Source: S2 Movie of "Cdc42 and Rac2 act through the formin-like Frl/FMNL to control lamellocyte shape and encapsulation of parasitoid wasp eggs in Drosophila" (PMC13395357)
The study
Lamellocytes are very large blood cells of Drosophila larvae that normally form after parasitoid wasps lay eggs in the larva, and they help to enclose those eggs. The authors examine their shape, stiffness and actin cytoskeleton, and use RNAi to test which actin regulators matter.

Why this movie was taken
It is part of the basic description of lamellocytes, showing them inside an intact animal rather than isolated on a dish. The animal is a living third-instar hop[Tum-l] larva, a JAK/STAT gain-of-function mutant that constitutively makes many lamellocytes. Tep4-Gal4 drives Lifeact-GFP, which marks F-actin, in the lamellocyte lineage; the single channel is shown in grey. The larva was briefly chilled, placed ventral side down in a glass-bottom dish and held by gentle pressure from a coverslip. Labels in the frames mark the fat body (white) and, in the first frame, some lamellocytes (yellow arrows). Single panel; images were acquired every 516 ms for 10 min, and the printed clock runs from 00:00 to 09:59 (min:sec). The file repeats frames. Scale bar 200 µm.

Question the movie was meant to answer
What do lamellocytes look like inside a living larva, and how do they behave over ten minutes, in position and in shape?

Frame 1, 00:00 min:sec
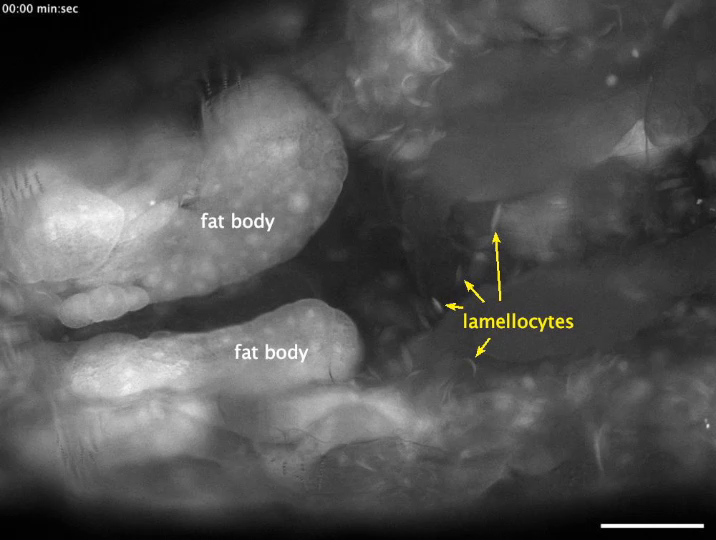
A Drosophila larva has an open circulation: hemolymph fills the body cavity, bathes the organs directly, and is moved by the dorsal vessel and by contractions of body wall and gut. Blood cells either drift in this fluid or attach to tissues. Lamellocytes, normally made after wasp attack, are broad, very thin cells that join other hemocytes in walling off the wasp egg. Here overactive JAK/STAT signalling (hop[Tum-l]) produces them without a wasp, so the movie shows how they travel and whether they hold their shape in the body, rather than encapsulation.

The larva is intact, with rows of denticles on the ventral cuticle lying over the tissue. Two large fat body lobes border dark, hemolymph-filled space; their glow is probably driver activity or autofluorescence plus out-of-focus light, so brightness alone does not identify a lamellocyte. Beyond the lobe tips, the arrowed lamellocytes carry Lifeact-GFP-labelled F-actin and appear as slender spindles and a curved sliver, roughly 25–55 µm long. These are probably flat discs seen edge-on, the curved one suggesting that the sheet can bend. Similar slivers crowd near other tissues. One frame cannot tell drifting cells from attached ones, or a fixed curve from a passing bend.

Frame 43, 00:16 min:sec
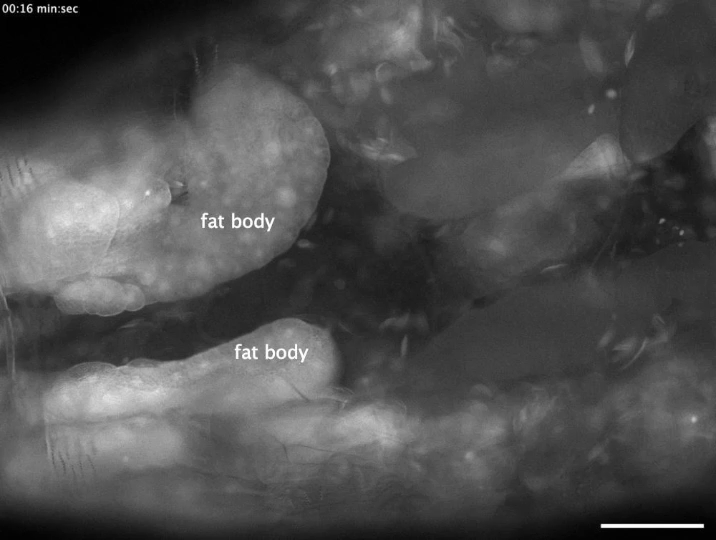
The lamellocytes are being carried through the hemolymph, which settles the drifting-or-attached question for at least some of them. Within the first two seconds the slivers beyond the fat body lobe tips have already rearranged, while the lobes barely shift, so these cells are not fixed to the neighbouring organs. This is too fast for crawling and points to fluid flow.

The larva itself then moves. The upper fat body lobe edges forward by about 15 µm until 00:11, and around 00:12–00:13 it snaps back by roughly 60 µm within about a second, ending nearly 40 µm behind its start. The lower lobe changes outline, neighbouring organs slide, denticle rows near the upper lobe shift too, and a fold that had opened along the lower body wall flattens out. Body wall muscle contraction or its release is the likely driver, moving cuticle, organs and fluid together. Lamellocytes now appear beside the upper lobe, in the channel between the lobes and in a new group over the organ farther along the body. Some look like thin spindles and others broader ovals, as expected of discs tumbling between edge-on and oblique views. Individual free cells cannot be followed across this interval, so active shape change remains untested.

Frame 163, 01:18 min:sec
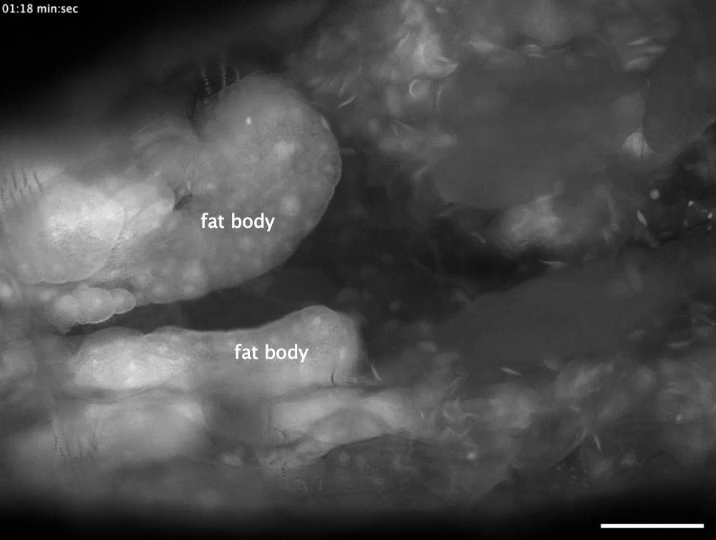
The larva keeps its hemolymph stirred by repeated small movements, and the free lamellocytes are continually redistributed. The fat body lobes rock back and forth instead of drifting one way: the upper lobe retreats at about 00:21, 00:32, 00:46, 00:56 and 01:07, roughly every 10–14 s and by 20–45 µm, recovering each time and ending some 20 µm beyond where it began. The lower lobe flattens, tilts and flattens again, so the channel between the lobes narrows, partly reopens and narrows again. Body wall contraction, perhaps with gut movement, would explain this reversible squeezing.

Slivers crowd the space beyond the lobe tips at 00:26, yet few remain in focus there at 01:18; some may simply have left the focal plane. By contrast, a dense group beside the upper tissue persists, and at least one member is the same individual: a cup-shaped cell about 40 µm across, lying against the tissue, is recognisable from about 00:25 to 01:18 and moves with that tissue. Its bright curved rim persists although its outline looks more oval as it tilts around 01:00. Those lamellocytes are therefore held, by adhesion or in a sheltered pocket, and this one keeps its curve, while most free cells remain straight spindles.

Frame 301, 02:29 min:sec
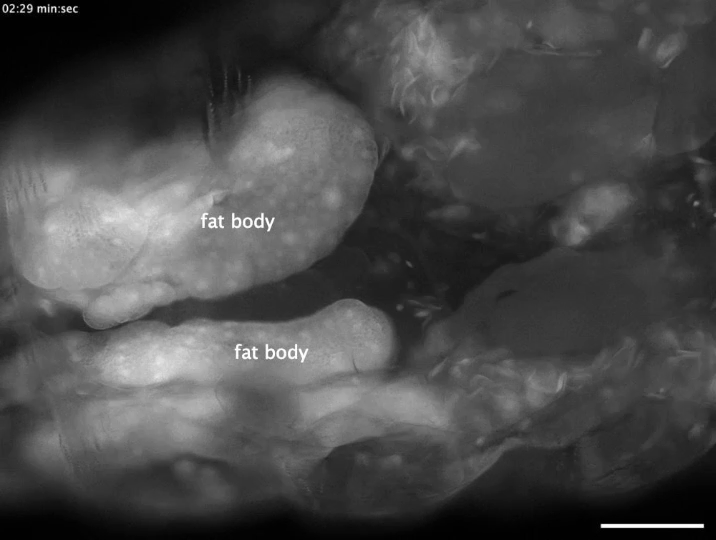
The larva's internal organs shift along the body cavity while the free lamellocytes keep circulating past them. Both fat body lobes creep forward with small reversals until about 02:26, then surge, the upper by nearly 40 µm in three seconds, ending some 60 µm beyond their positions at 01:18. The ventral denticles move much less, so the lobes slide inside the body wall, probably pushed by muscle contraction and displaced hemolymph. A tissue cluster between the darker organs blurs and sharpens repeatedly, showing movement in depth too; changing counts of visible cells therefore do not measure how many are present.

Lamellocytes pass the lobes without settling: a broad, faintly outlined one beside the upper lobe at 01:29 and a spindle over the lower lobe at 01:42 are soon gone. The broad outline fits a thin sheet turned partly face-on. The group beside the upper tissue persists, and many cells, several curved, now line the lower tissue, perhaps retained in sheltered spaces. The cup-shaped cell in the upper group stays in place throughout and holds its curved rim for this whole interval, although its neighbours and the organ beside it are jostled. For that cell the curve is a stable shape, not a passing bend.

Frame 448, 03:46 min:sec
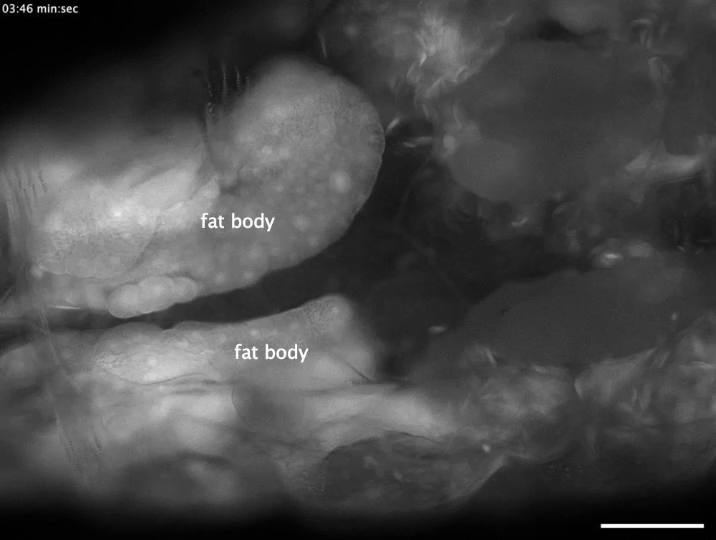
The larva keeps rocking its organs and then pushes them farther forward, and the free lamellocytes again redistribute with the moving hemolymph. The upper fat body lobe swings back and forth by about 30–40 µm, moves forward by some 30 µm around 03:31–03:34 and ends slightly ahead. The lower lobe's tip becomes peaked for only about a second near 03:20, is rounded again at once, advances with the upper lobe, and is peaked again at 03:46. Such brief reversals fit a soft organ squeezed and tilted by body wall or gut contraction, not remodelling. The channel between the lobes opens at its far end, giving hemolymph a wider path.

Lamellocyte spindles and ovals occupy the space beyond the lobes through much of the first 45 seconds, with a loose shoal near the lower lobe at 03:12; they thin out from about 03:19, and nearly all have gone by 03:46, while others lie at the upper lobe's tip. None visibly settles on the fat body. Around 03:22 the cluster between the dark organs comes into focus with bright slivers packed over it, so cells are gathered there too. The group beside the upper tissue remains, and its cup-shaped member can still be recognised at 03:46, more than two minutes after it was first clear, with the same curved rim. Retention and a stable shape thus go together in this cell.

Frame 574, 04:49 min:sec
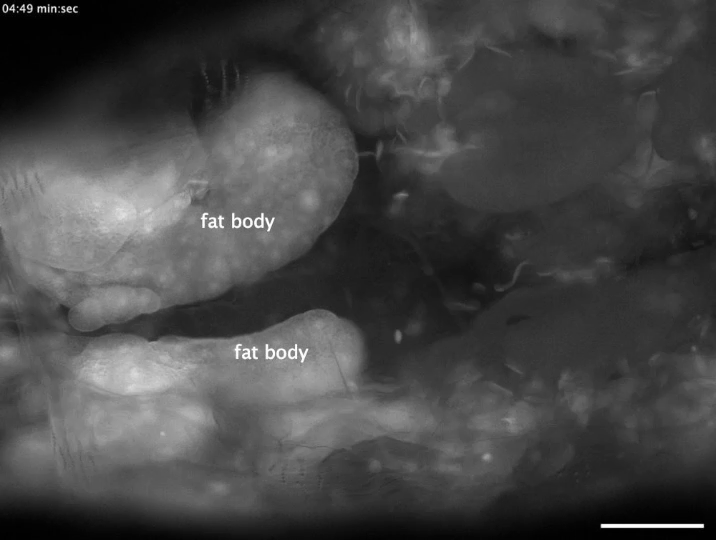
The larva pushes its fat body lobes forward and then draws them back, again stirring the hemolymph without carrying the organs steadily one way. The lower lobe extends into a rounded tip by 03:56 and stays there until about 04:18. Both lobes then withdraw in steps, the upper ending roughly 45 µm behind its 03:46 position, while the ventral denticles barely shift. This fits organs sliding inside the body wall as muscle contraction displaces fluid.

Not all lamellocytes turn over. At 04:06 a tight packet of slivers, over 100 µm long, sits on the dark lower organ; it stays together for several seconds and then lifts away and out of focus as one body, so these cells are stuck to each other or to a mobile tissue. A bowed sliver on the same organ's lower margin keeps its place and its bow from about 04:08 to 04:24. In the open hemolymph a compact bright oval, about 15 by 25 µm, tumbles and is carried up to about 90 µm in a second from 04:44, without losing its oval form. At 04:49 a sinuous sliver over 60 µm long lies at the dark lower organ's edge. If that is one cell, it is a sheet curved in two directions; two cells joined end to end could look similar. The group beside the upper tissue still persists.

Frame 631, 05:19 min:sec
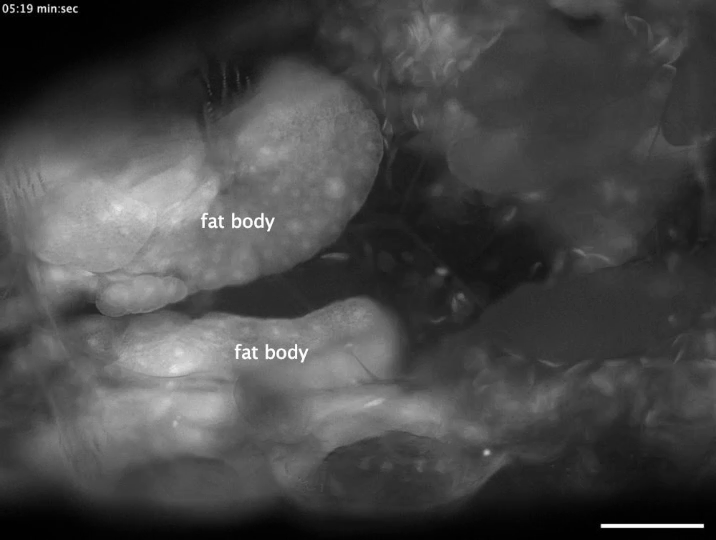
The larva slides its fat body lobes forward again, but the two do not move as one block. The lower lobe hesitates until about 04:55 and then advances almost steadily, ending about 65 µm ahead. The upper first slips back by about 45 µm within three seconds, recovers by 05:08, dips briefly at 05:10 and then surges to finish about 40 µm ahead. The small scalloped lobule on its edge follows the same path with its outline largely intact. This fits soft organs pushed by uneven local pressure, probably from body wall or gut contraction. The dark organs farther along also shift in and out of focus.

Free lamellocytes again turn over within seconds. The sinuous sliver is gone by 04:52, with two separate slivers near its place, so it may have been two cells end to end. A cluster of spindles lies just beyond the lower lobe at 04:55 and soon scatters. By 05:19 new cells line the upper lobe's tip and edge, some possibly touching it, but sustained attachment is not shown. In the retained group beside the upper tissue, a rounded body with two bright ridges stays recognisable from about 04:56 to 05:19, and clearly curved cells lie around it. These cells are held, and their curvature looks persistent.

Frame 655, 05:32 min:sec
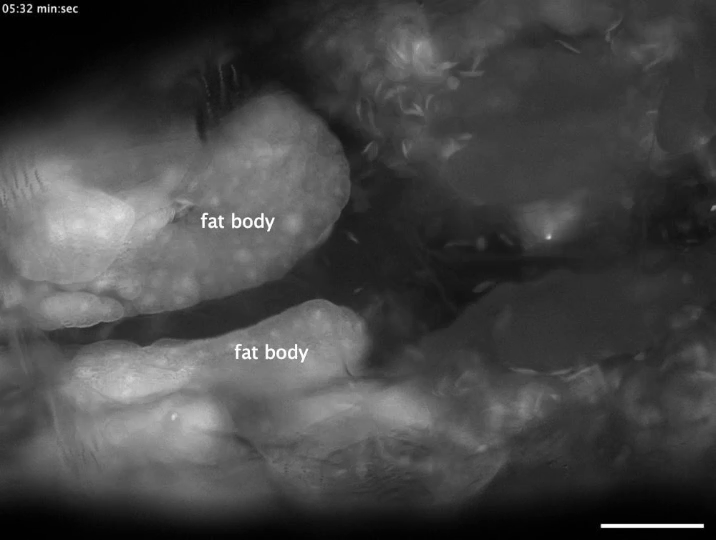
The larva pulls its fat body lobes back in two quick jerks, with slower recovery in between. The upper lobe's tip withdraws nearly 50 µm within about two seconds, and its scalloped lobule moves roughly twice as far; both then creep forward until about 05:30 before jerking back again. The lobe is therefore being deformed as well as carried. The lower lobe starts later and withdraws more gradually, ending about 60 µm back. Fast pulls followed by slower return fit muscle contraction and relaxation, although the contracting muscle is not seen.

Hemolymph movement again rearranges the free lamellocytes: several spindles lie just off the upper lobe's tip by 05:30, and few remain there at 05:32. The retained group beside the upper tissue comes into sharper focus, with many distinctly curved cells, so curvature is common in that group, whether built into the cells or imposed by their contacts. Long slivers along the margin of the dark lower organ probably are sheets lying against its surface, seen edge-on. No individual cell visibly changes shape.

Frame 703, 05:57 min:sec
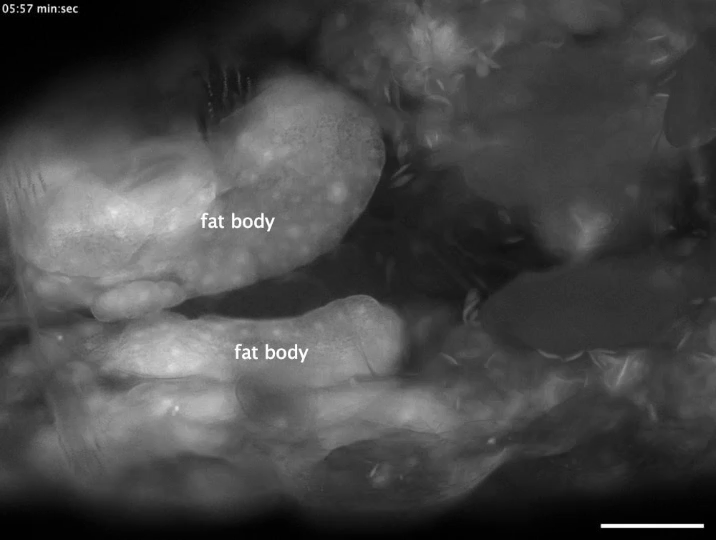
The larva's fat body lobes rock through one small cycle and then surge forward, as though a stronger contraction has pushed them from behind. The upper lobe edges ahead until 05:40, slips back about 40 µm by 05:44 and recovers; the lower lobe does not share that retreat. In the last five seconds both jump forward, ending roughly 70 µm ahead, while the denticles shift far less. The scalloped lobule travels over 100 µm and closes against the lower lobe, so the fat body is again deformed as well as carried, narrowing the near end of the hemolymph channel.

Free lamellocytes off the upper lobe's tip keep changing, from long spindles at 05:48–05:52 to two broader ovals at 05:57, consistent with tumbling discs. Curved slivers still line the dark lower organ's margin after it moves, suggesting that some cells there are attached or lodged. A looped structure about 65 µm long now lies at that organ's tip: perhaps one folded sheet, or several cells overlapping. Active shape change is still not shown.

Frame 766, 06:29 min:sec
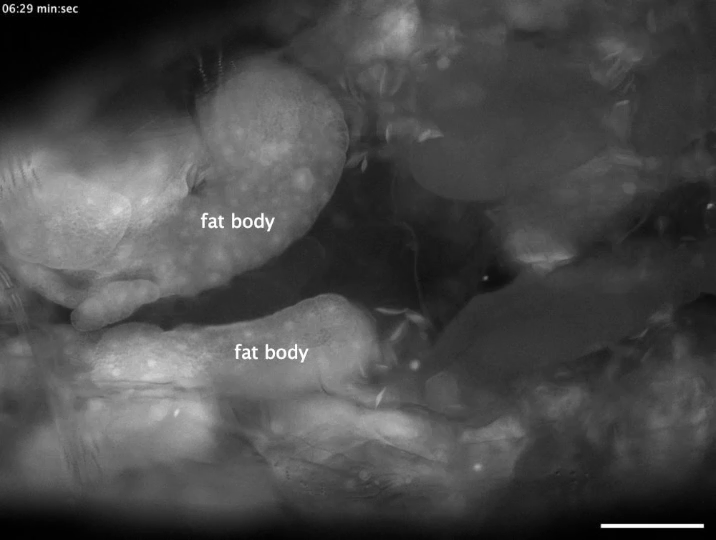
The larva drives its fat body lobes through another back-and-forth cycle, then withdraws much of its inside together. The upper lobe slips back about 45 µm by 06:13, jumps forward roughly 75 µm by 06:18, and retreats, mostly after 06:24, to end about 70 µm behind its start; the lower lobe ends about 55 µm back. The dark lower organ shifts the same way by around 100 µm, while the denticles move much less, so a strong body wall contraction probably pulled several organs along inside the cuticle.

Free lamellocytes turn over again. Several spindles now lie off the lower lobe's tip, three of them meeting at one point like a tripod, so neighbouring lamellocytes probably stick together by their ends or edges; a small, bright, rounded body sits beside them. The looped structure has gone, so it was not firmly fixed there. Cells along the dark organ's margin are no longer distinct, probably through defocus. Small slivers in the upper lobe's cleft reappear there as the lobe moves: perhaps lamellocytes lodged in the fold, though folded fat body edges could look similar. Active shape change is still not shown.

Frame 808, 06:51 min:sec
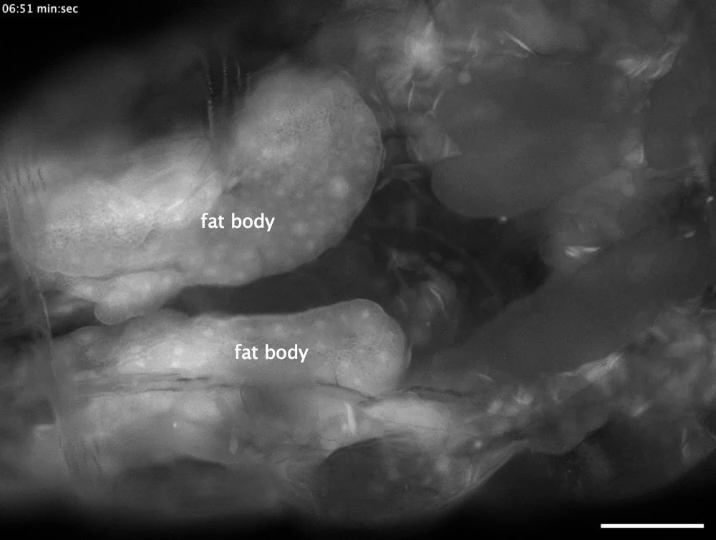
The larva rocks its fat body lobes and then thrusts them forward. The upper lobe is not quiet: it slides forward by about 55 µm between 06:34 and 06:39, drops back within a second or two, and hovers until 06:48. Between 06:48 and 06:50 both lobes surge, by roughly 75 and 100 µm, and the lower becomes longer and blunter. The denticles shift less, so a contraction behind the lobes probably pushed them along inside the cuticle.

A loose clump of lamellocytes hangs off the lower lobe's tip through most of this interval. The spindles that met at a point at 06:29 stay grouped as they swing through different angles, and the small rounded body stays beside them until about 06:48. They look like thin spindles at first, broader ovals around 06:43 and a blurred swarm with curved slivers at 06:51. This fits a group of discs turning together in the fluid, loosely bound to each other and not simply replaced by new cells. Slivers in the upper lobe's cleft stay there until 06:47, then disappear as the cleft closes, so they are lodged cells or folds of the lobe itself. The retained group beside the upper tissue persists. Active shape change is still not shown.

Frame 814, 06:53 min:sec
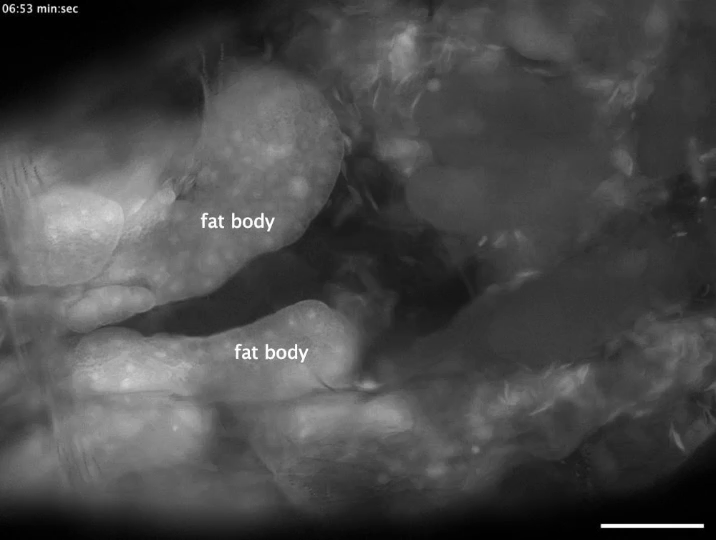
The larva pulls its fat body back almost as quickly as it pushed it forward, undoing most of the previous surge in under two seconds. The lower lobe leads, withdrawing about 40 µm by 06:52 while the upper moves about 20 µm. Both then retreat nearly 60 µm more, and the hemolymph channel reopens between the scalloped lobule and the lower lobe. Denticles near the lobe bases barely shift, so this again fits muscle-driven sliding inside the cuticle, with elastic recoil possibly helping.

Slivers in the upper lobe's cleft reappear as it opens, strengthening the view that they are lodged cells or folds rather than passing cells. Free lamellocytes rearrange again: the swarm off the lower lobe blurs, while spindles appear beside the upper lobe's edge. Under the lower lobe's tip, a bright sliver gives way to a broader, folded-looking body, then a compact spot. If this is one lamellocyte, turning or passive bending is likelier than active remodelling, but its identity is uncertain.

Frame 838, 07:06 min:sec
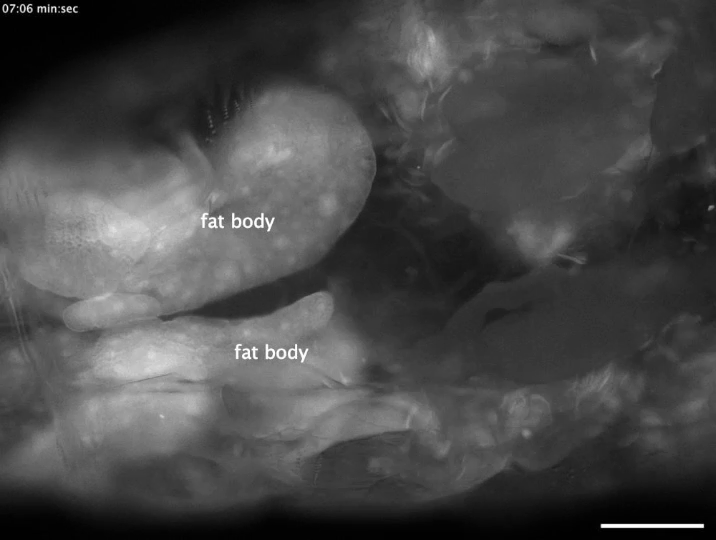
The larva lets its fat body drift, then contracts hard enough to move the body wall as well. The upper lobe first slips back about 25 µm, creeps forward, then advances roughly 45 µm between 07:00 and 07:04 and a little more by 07:06. Nearby denticles shift with it and come into focus, so this time the cuticle seems to be carried along rather than the lobe only sliding inside it. By 07:06 the lower lobe's rounded end has become a narrow, raised tip with a blurred body behind it, probably through tilting and squeezing, and the channel between the lobes narrows.

The loose clump of lamellocytes keeps hanging off the lower lobe's tip until about 07:00. As the lobes advance, a similar bundle slides away toward the dark organs by 07:04, so the clump is probably swept off by the moving hemolymph without coming apart. Tissue near the lower body wall folds away from 07:00, opening a hemolymph pocket in which free lamellocytes appear as short spindles; few remain distinct there at 07:06. A tuft with sharp slivers now sits at the edge of the dark upper organ, perhaps lamellocytes held on tissue that moved into view. The retained group still persists, its curved cells fanned out, but no single cell can be shown to change shape.

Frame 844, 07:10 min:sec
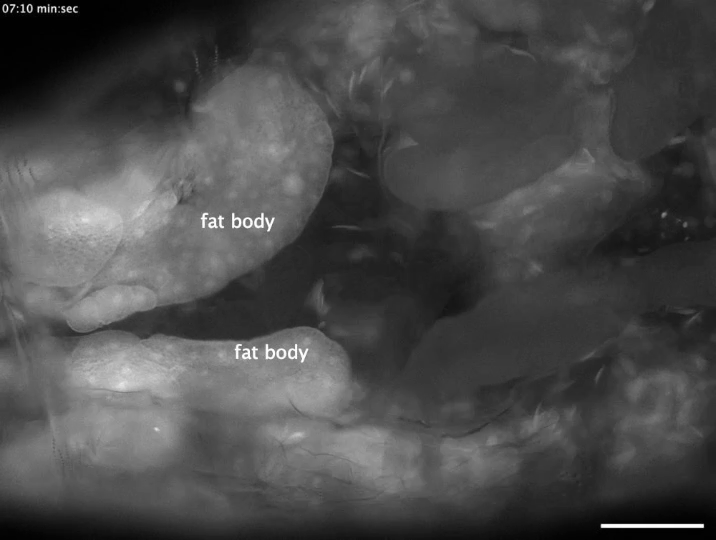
The larva reverses its push and draws its organs back together. The upper lobe stays forward until about 07:08, then pulls back sharply, ending about 90 µm behind its 07:06 position. The dark upper organ follows by a similar distance and nearby denticles also shift, so a body wall contraction or its release probably moved everything. The lower lobe's narrow tip broadens into a rounded end, supporting tilting rather than lasting deformation. The hemolymph channel reopens, while the pocket near the lower body wall closes.

A free lamellocyte can probably be followed here: a broad, folded-looking body, roughly 70 µm long, travels about 150 µm back between 07:08 and 07:10. It keeps moving after the lower lobe has nearly stopped, so fluid carries it. Its outline goes from leaf-like to hooked and back to leaf-like within these two seconds; such a quick return is easier to explain by the sheet turning over than by active remodelling. A sharp spindle off the upper lobe stays straight for the last second. The upper lobe's cleft now shows fan-like creases, favouring folds over lodged cells there.

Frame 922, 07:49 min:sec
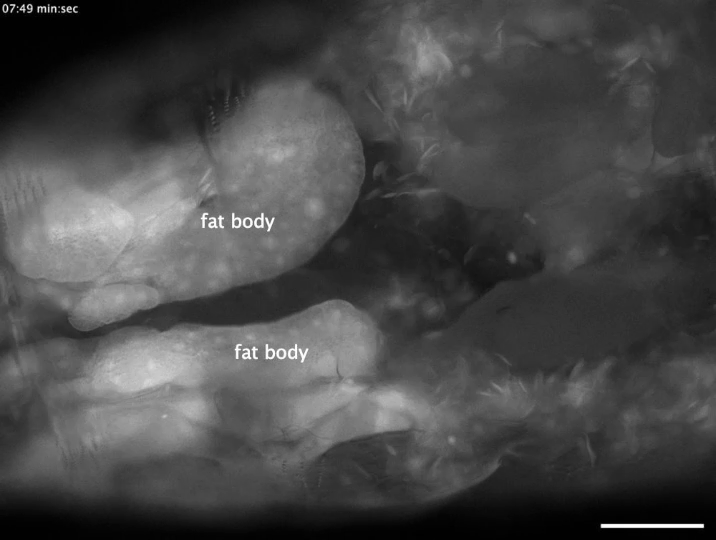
The larva rocks its fat body for about half a minute, then pushes it forward along with part of the body wall. The upper lobe wavers over about 45 µm until 07:37, furthest back near 07:31, then advances mostly by 07:43, with one brief dip at 07:46. Both lobes end roughly 55 µm ahead, and the lower lobe's tip is rounded. Denticles near the upper lobe also shift, and a dark pocket opens beside the lower body wall from 07:37, so contraction is probably buckling the wall as well as displacing organs.

Free lamellocytes keep changing place while the lobes only waver. One can be followed: a looped cell about 40 µm across appears at the lower lobe's tip at 07:15, is carried off through the hemolymph by nearly 90 µm in one second, and still shows the same loop at 07:21. A freely floating cell therefore keeps its bowl-like curve without contact from tissue. By 07:49 several spindles and ovals, some roughly parallel, gather off the upper lobe, perhaps oriented by flow through the gap. Sharp slivers fan out again along the lower tissue, supporting the idea that those cells had been retained but out of focus. The group beside the upper tissue persists. Active shape change is still not shown.

